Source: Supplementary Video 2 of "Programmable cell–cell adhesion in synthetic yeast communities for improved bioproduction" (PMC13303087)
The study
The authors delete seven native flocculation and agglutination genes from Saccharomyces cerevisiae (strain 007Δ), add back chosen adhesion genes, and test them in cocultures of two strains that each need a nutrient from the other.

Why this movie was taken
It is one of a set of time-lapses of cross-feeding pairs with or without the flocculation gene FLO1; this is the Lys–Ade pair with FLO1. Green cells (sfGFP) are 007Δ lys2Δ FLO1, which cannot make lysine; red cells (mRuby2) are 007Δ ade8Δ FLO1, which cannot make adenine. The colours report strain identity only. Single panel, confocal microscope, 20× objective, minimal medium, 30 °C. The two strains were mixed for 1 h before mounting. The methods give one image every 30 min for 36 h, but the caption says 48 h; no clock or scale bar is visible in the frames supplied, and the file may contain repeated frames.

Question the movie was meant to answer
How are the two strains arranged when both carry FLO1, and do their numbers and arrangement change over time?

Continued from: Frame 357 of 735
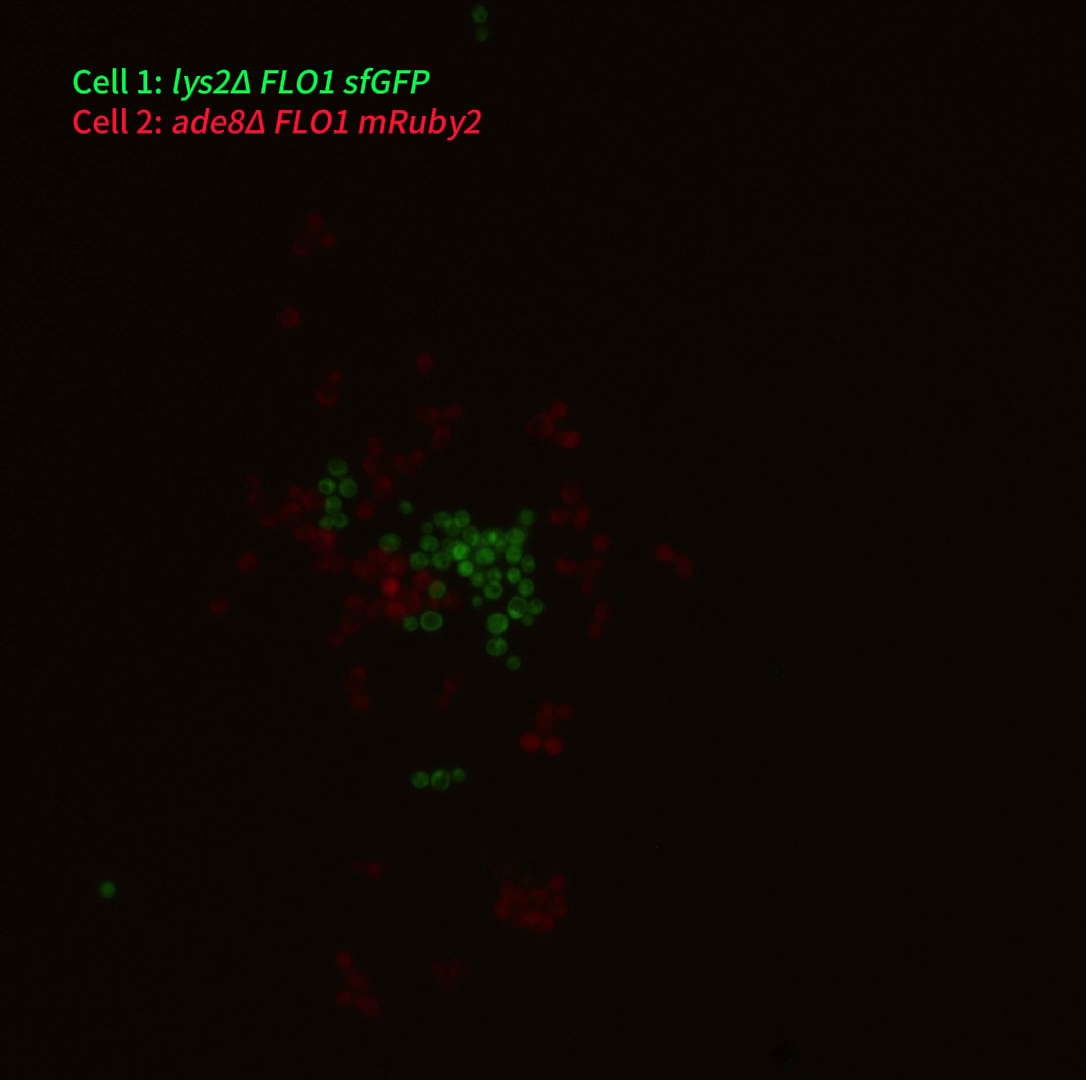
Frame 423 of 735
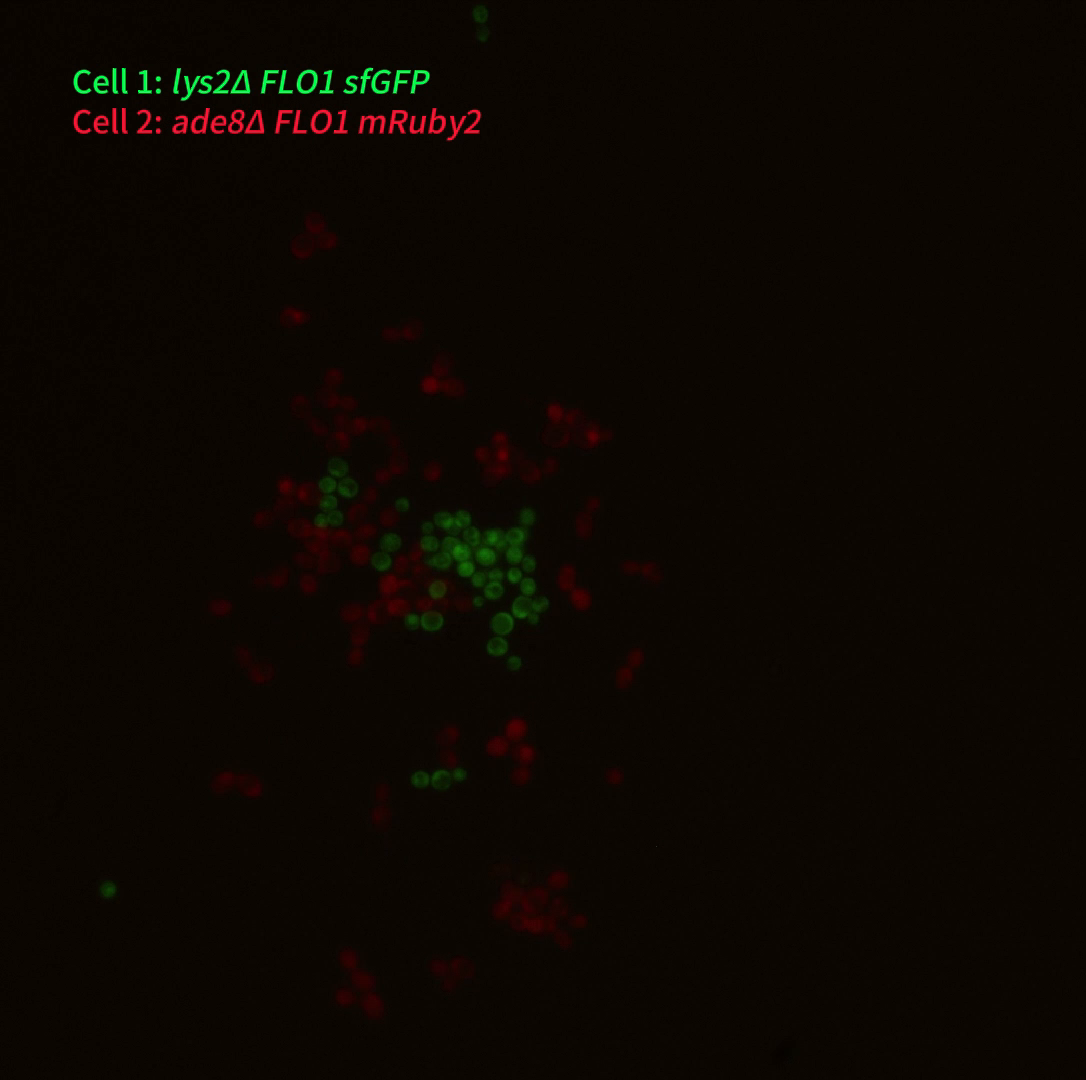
The ade8Δ strain is still multiplying, mostly as loose groups outside the lys2Δ mass. Cells fill in around and above the upper-left lys2Δ six, including a curved file, and the clump below broadens again, so a purine supply probably persists. Not all gains are births: a compact ade8Δ group appears above the floc late on as its opposite flank thins, suggesting relocation, though some cells could have drifted in. The original left patch also loosens further. Many roaming cells travel as doublets, perhaps mothers with daughters still attached.

The lys2Δ cells still gain no clear number. The pair now on the left flank is no birth: a cell leaves the floc edge partway through and settles against the lone cell there. Elsewhere they hold position. ade8Δ cells come close to the isolated lys2Δ trio, yet it adds none. Proximity to the partner is therefore not enough over this interval; ade8Δ cells probably release too little lysine, or starved lys2Δ cells recover slowly or have lost viability.

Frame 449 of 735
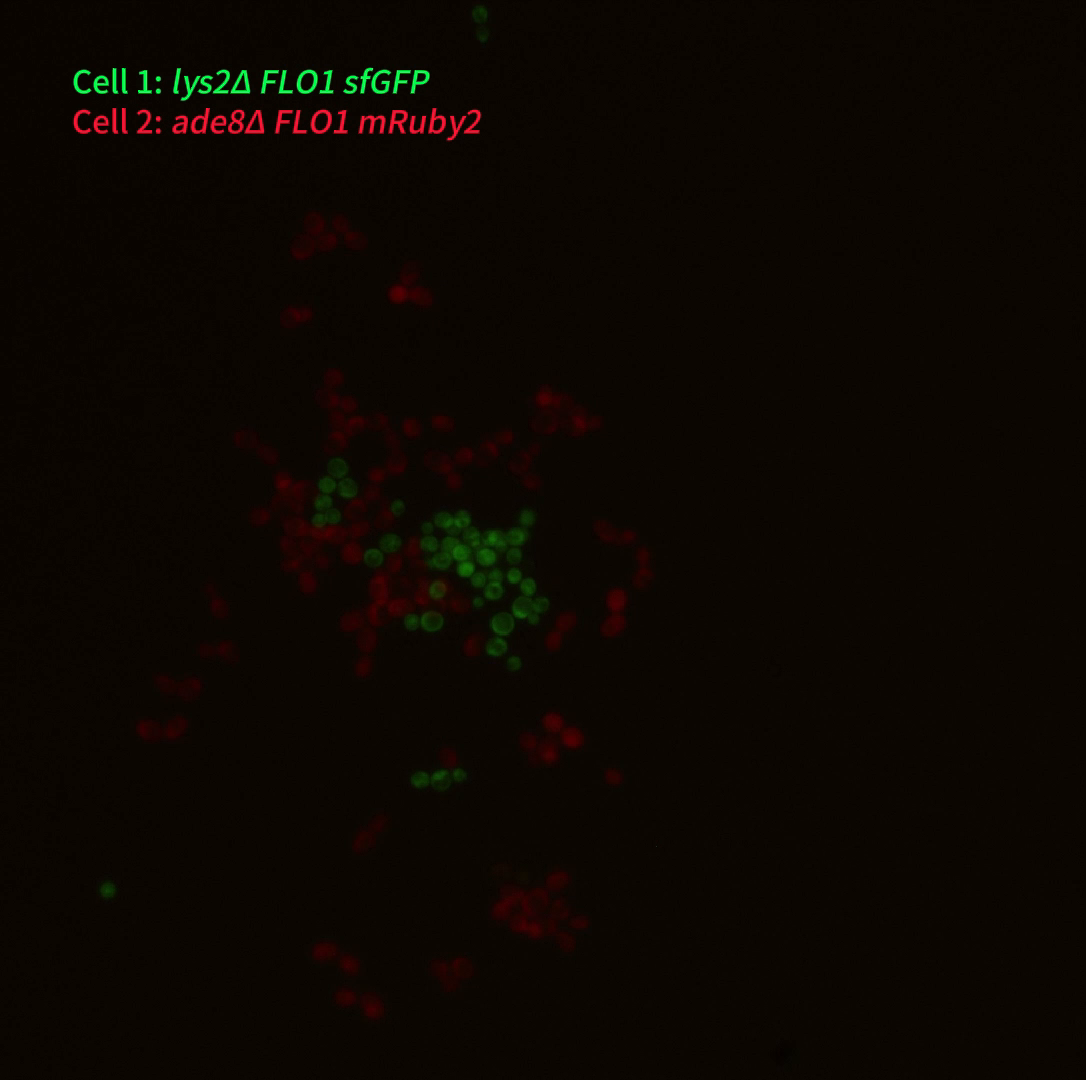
The ade8Δ cells are still growing here as well as redistributing. Their signal area and total mRuby2 each rise by about a tenth in roughly 1.7 hours, almost none of it at the margins of the field, so births are probably involved even though none can be picked out. The compact group above the floc opens into a loose, shifting file of single cells and doublets. Bonds probably break and re-form there, perhaps leaving mother–daughter pairs attached. Farther out, the enlarged upper group gains an arriving pair, so that is not birth; the four cells below the floc move together, while the lowest group separates into two pairs. One ade8Δ cell settles near the large lys2Δ cells at the floc's lower edge, renewing proximity without building a mixed cluster.

The lys2Δ cells still show no births: the upper-left six and isolated trio keep their numbers, the flank pair separates slightly, and one right-edge cell disappears, perhaps detached or out of focus. Persistent lysine limitation remains likely, though this interval is short for a division.

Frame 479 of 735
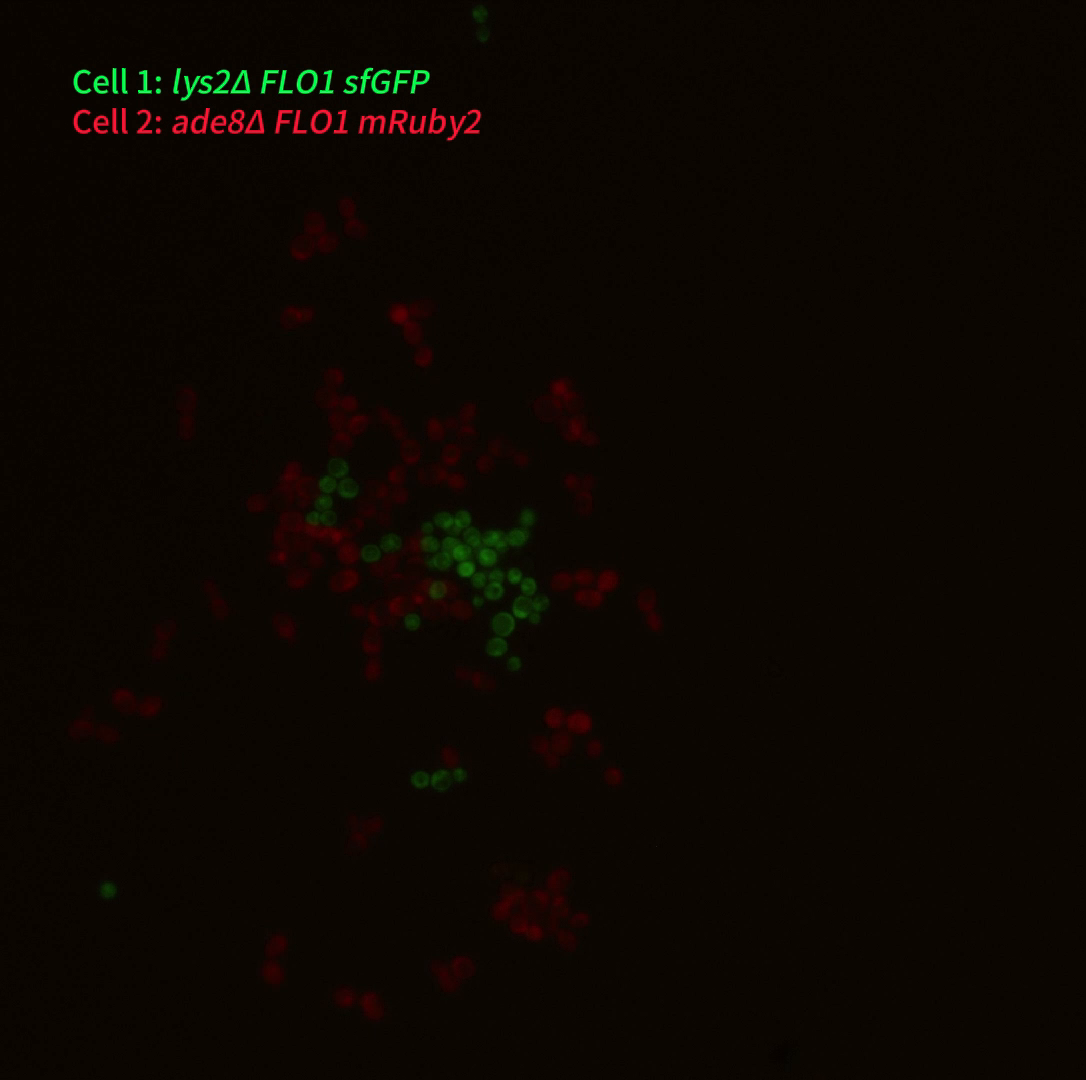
The mixed floc is now losing lys2Δ cells while ade8Δ cells keep reshuffling around it. A small lys2Δ cell above the flank pair disappears first, then the large cell at the lower left edge; one right-edge cell is also gone. None reappears nearby, and the upper-left group remains at six, so detachment or movement out of focus is likelier than local relocation, though lysis is possible. The large cell's small neighbour stays put, so the two were no longer joined as mother and bud, or separated then. With no visible births to replace these losses, lysine probably still limits this strain.

The ade8Δ cells mostly change partners: separate groups gather into a compact cluster beside the floc's right flank, the upper trio captures an arriving cell, and doublets to the left move outward. The ade8Δ cell that had settled near the large lys2Δ cells moves away, so contacts between strains remain brief here. The ade8Δ area still rises by almost a tenth, mostly away from the margins of the field, so some births are likely, although none can be separated from arrivals.

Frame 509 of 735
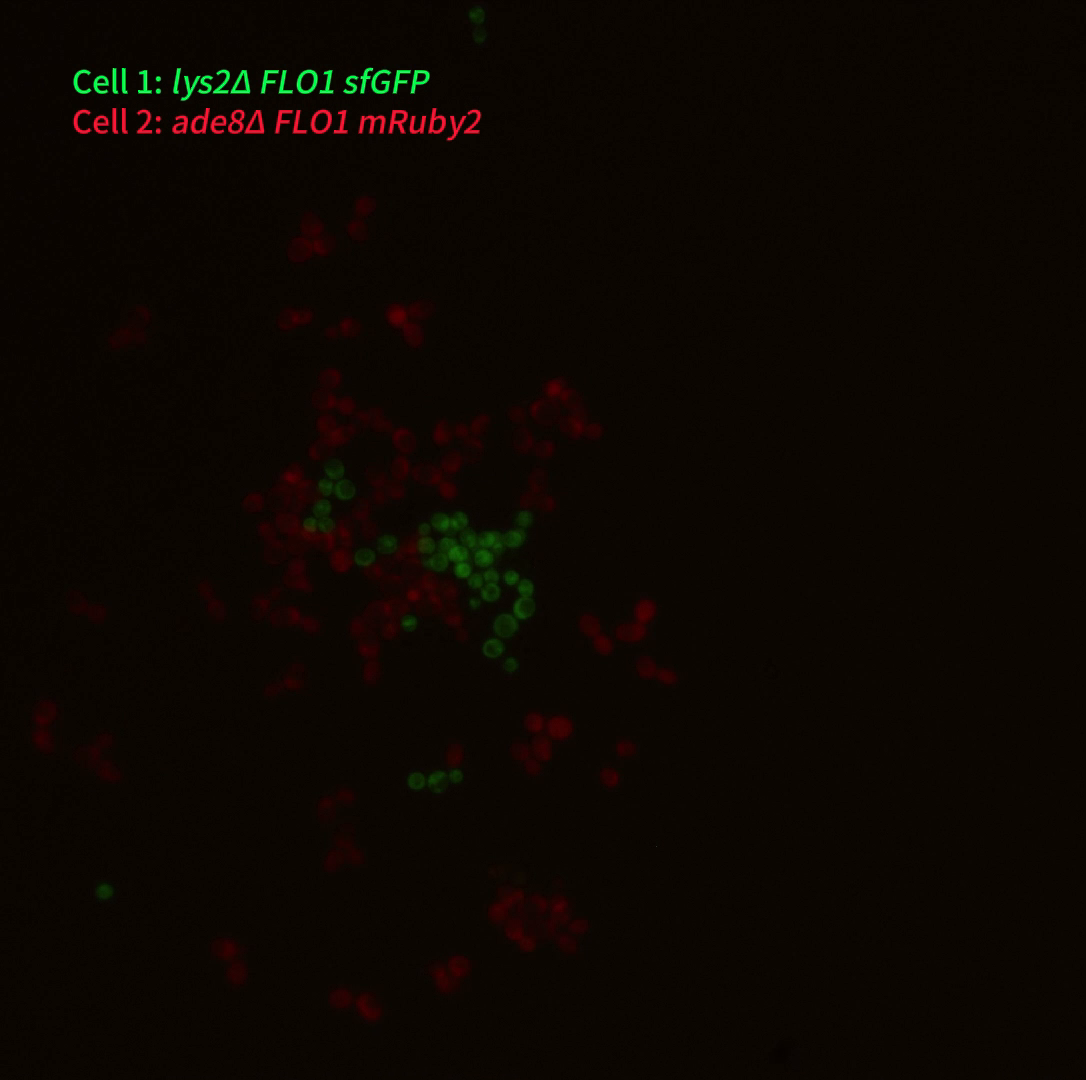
The mixed floc keeps shedding lys2Δ cells, while ade8Δ cells exchange places around it. Two small lys2Δ cells at the right edge vanish together early on, and the one lying on the ade8Δ patch below the floc disappears later. No matching cells turn up nearby, and the upper-left six and the isolated trio keep their numbers. Detachment or movement out of focus is therefore likelier than relocation, with lysis still possible. Losing the cell on the patch also removes one of the few remaining places where the strains overlap.

Among ade8Δ cells, the cluster that had gathered beside the right flank turns, moves outward and splits into doublets within a few images. Loose cells above the floc meanwhile seem to join the upper-right group. Flo1 contacts between these cells thus look short-lived; the recurring doublets are probably attached mothers and daughters. The ade8Δ area grows by about a tenth in roughly two hours. Some 40% of that gain lies at the margins of the field, including faint pairs at the far left that may be arrivals, but the rest makes continued growth likely.

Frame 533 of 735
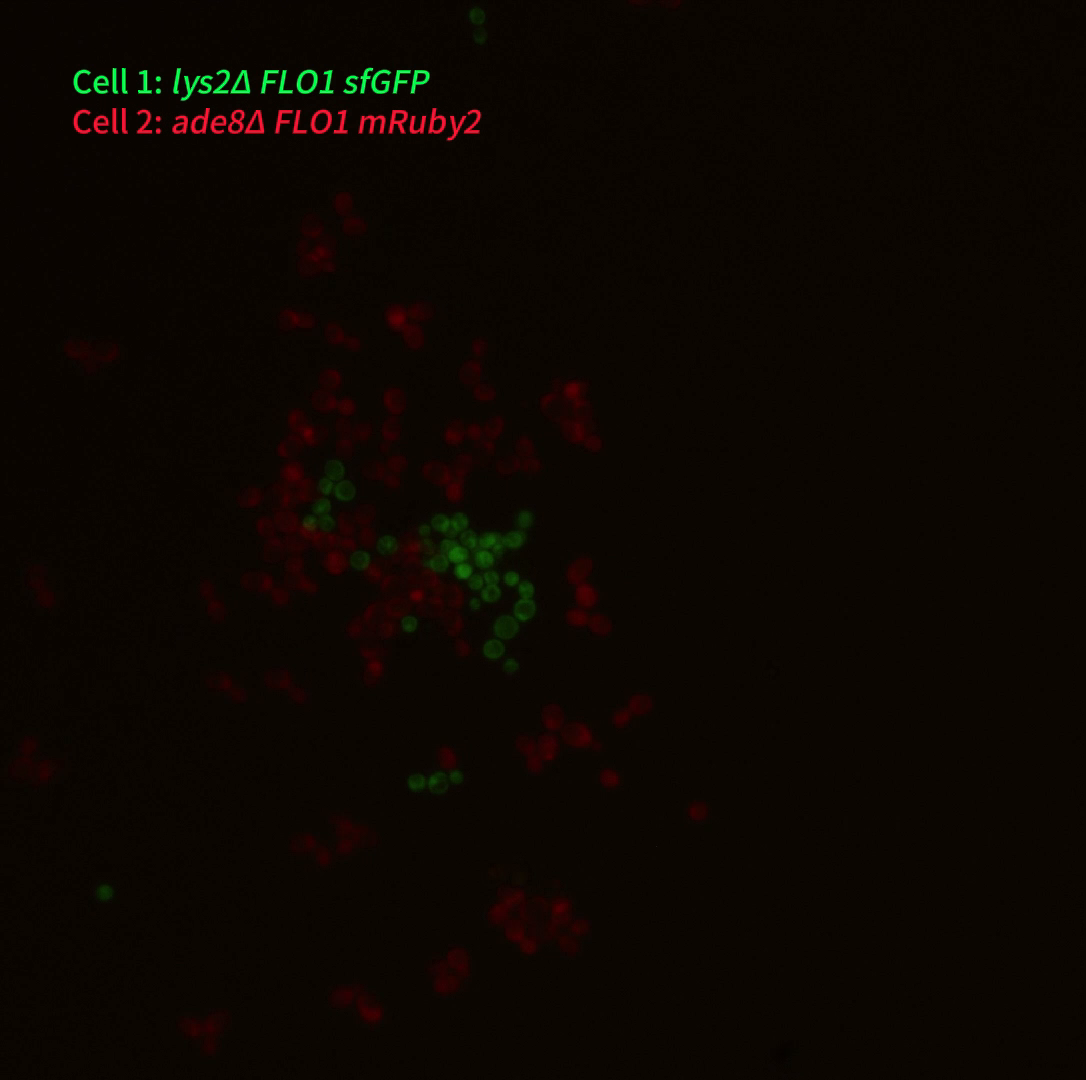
The ade8Δ cells keep trading neighbours around an almost static lys2Δ mass, and neither strain shows a clear birth. Beside the right flank, ade8Δ doublets that had split apart meet again within a few images and swing back toward the floc as a short chain, while another doublet appears to move down toward the lower group. Above the floc, the loose network breaks into separate small clusters. Because the same cells separate and rejoin, their bonds are probably weak enough for flow or jostling to break, yet still able to re-form.

The lys2Δ mass loses one more cell at the end, from its left edge where it overlapped ade8Δ cells. No match appears elsewhere, so detachment or a change of focus is likely, with lysis possible. An ade8Δ cell stays beside the isolated lys2Δ trio throughout, yet the trio adds none. Sustained contact with one partner therefore gives no visible rescue, though these few images are too short to rule out slow growth.

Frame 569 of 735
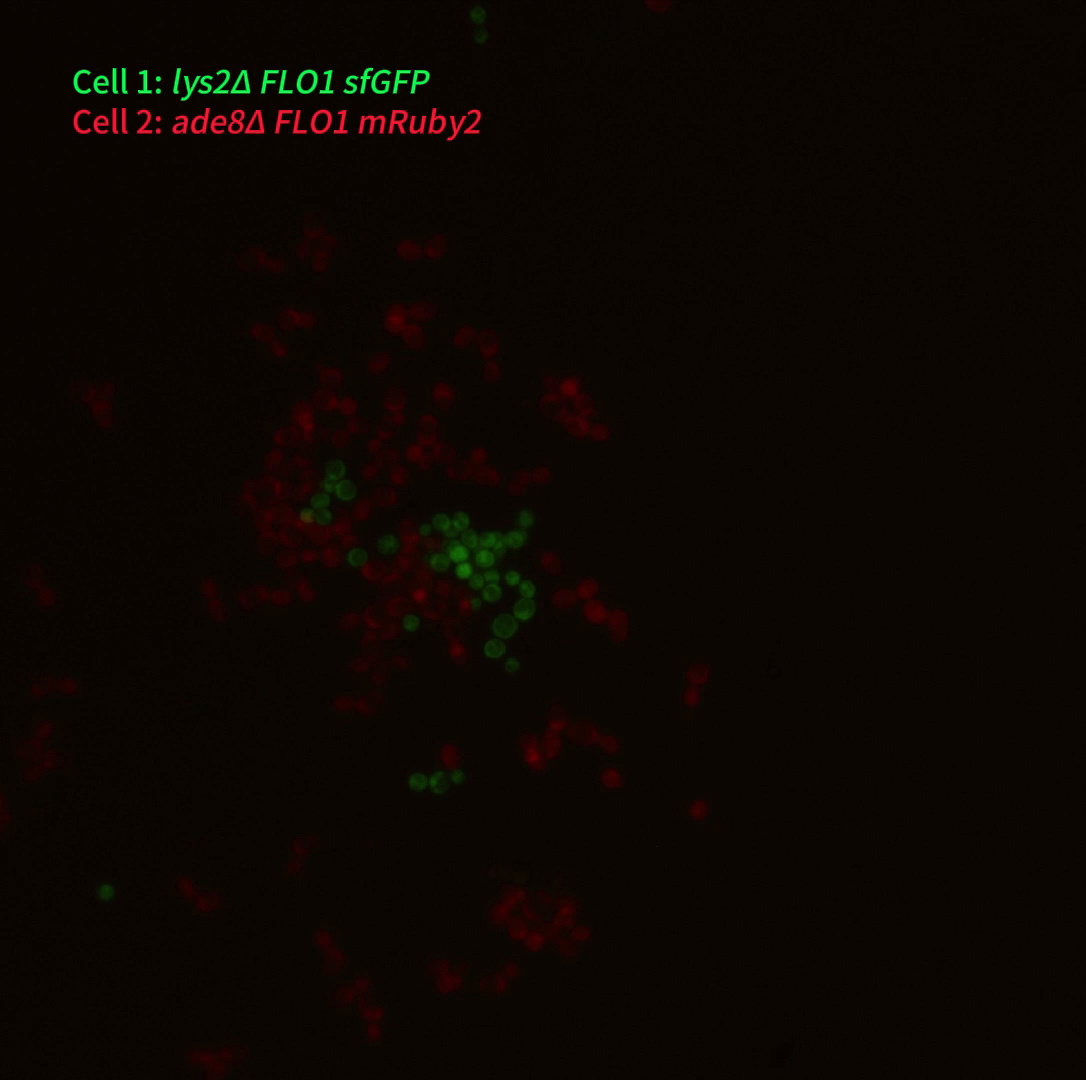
The ade8Δ cells keep circulating and slowly increasing around a lys2Δ population that neither grows nor, this time, clearly shrinks. The shedding of the last few intervals has paused: the main lys2Δ body, the upper-left six and the isolated trio all keep their numbers, so the remaining cells are probably the better anchored, to neighbours or glass. At roughly half-hourly imaging this spans over two hours, long enough for well-fed yeast to divide, so continued lysine limitation or lost viability remains likely.

ade8Δ adhesion looks uneven. Beside the right flank the chain swings and stretches outward, and a lone cell appears nearer the floc midway; it is already separate, so probably an arrival. A doublet leaves the lower group, and small clusters near the bottom break up. Yet the compact upper-right group and the large lower clump largely hold together, perhaps because cells with several contacts resist disruption better than those joined by one or two. The ade8Δ area rises by about an eighth, mostly away from the margins of the field, so growth probably continues even though arrivals and defocus obscure single births.

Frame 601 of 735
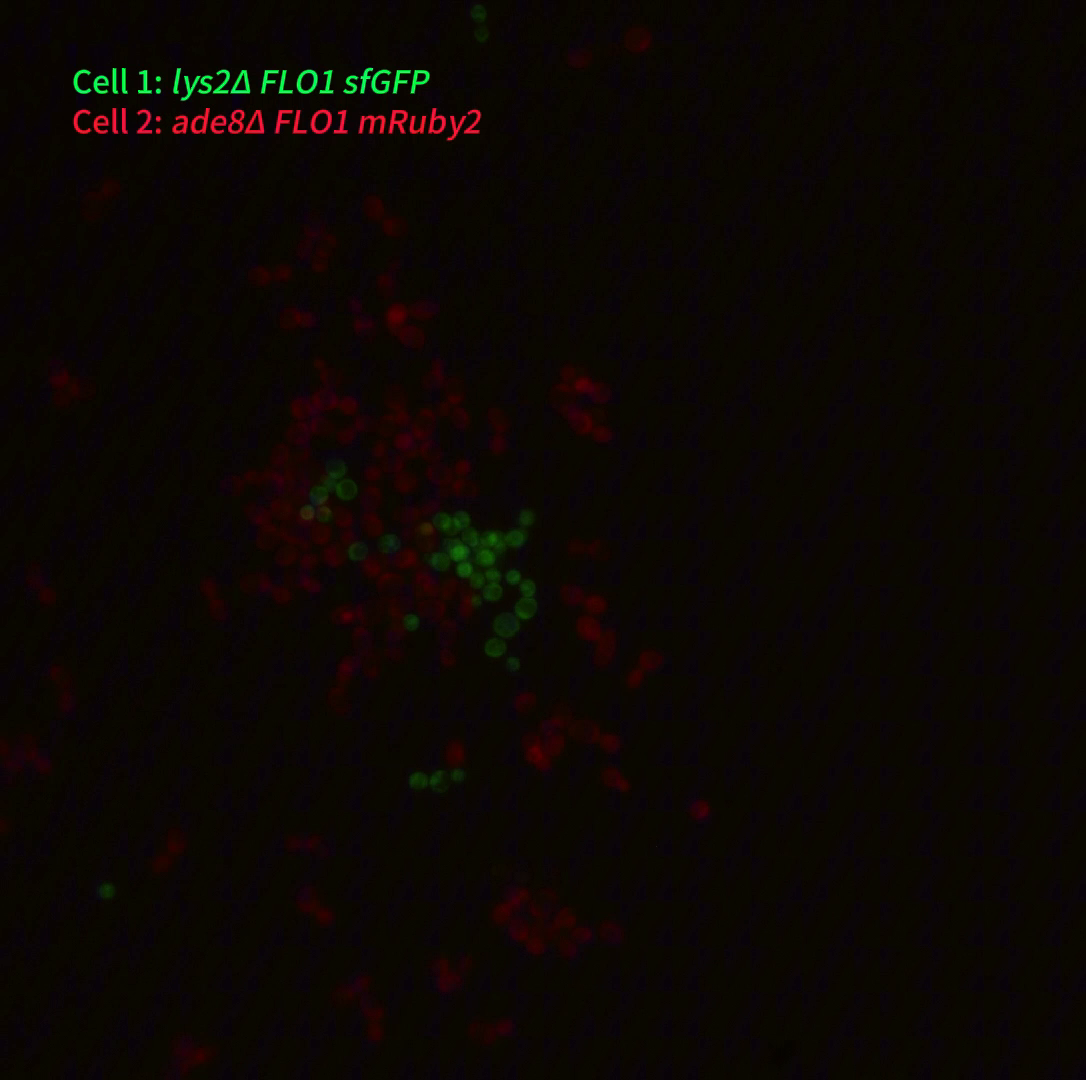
The ade8Δ cells are crowding back against the lys2Δ cells, through visible movement and probably some further growth. Early on, the chain beside the right flank swings upright. At about the same time, the loose file above the floc leaves its place, and a faint pair appears by that flank that may have come from it. A doublet farther out later drifts inward.

ade8Δ cells also fill in between the upper-left six and the main lys2Δ body. Mixed signal spreads from one of the six to its neighbour and stays, and late on it appears over a small lys2Δ cell at the floc's left edge. ade8Δ cells have probably settled above or below these cells, so not all contacts between the strains are brief, as I suggested earlier. Overlap alone cannot show Flo1 binding.

Even so, after roughly two more hours no lys2Δ cell is clearly gained or lost, consistent with continued lysine shortage or lost viability. Pairs appearing at the upper edge are probably arrivals, but the ade8Δ area rises by about 7%, mostly away from the margins of the field, so slow growth is the likelier reading.

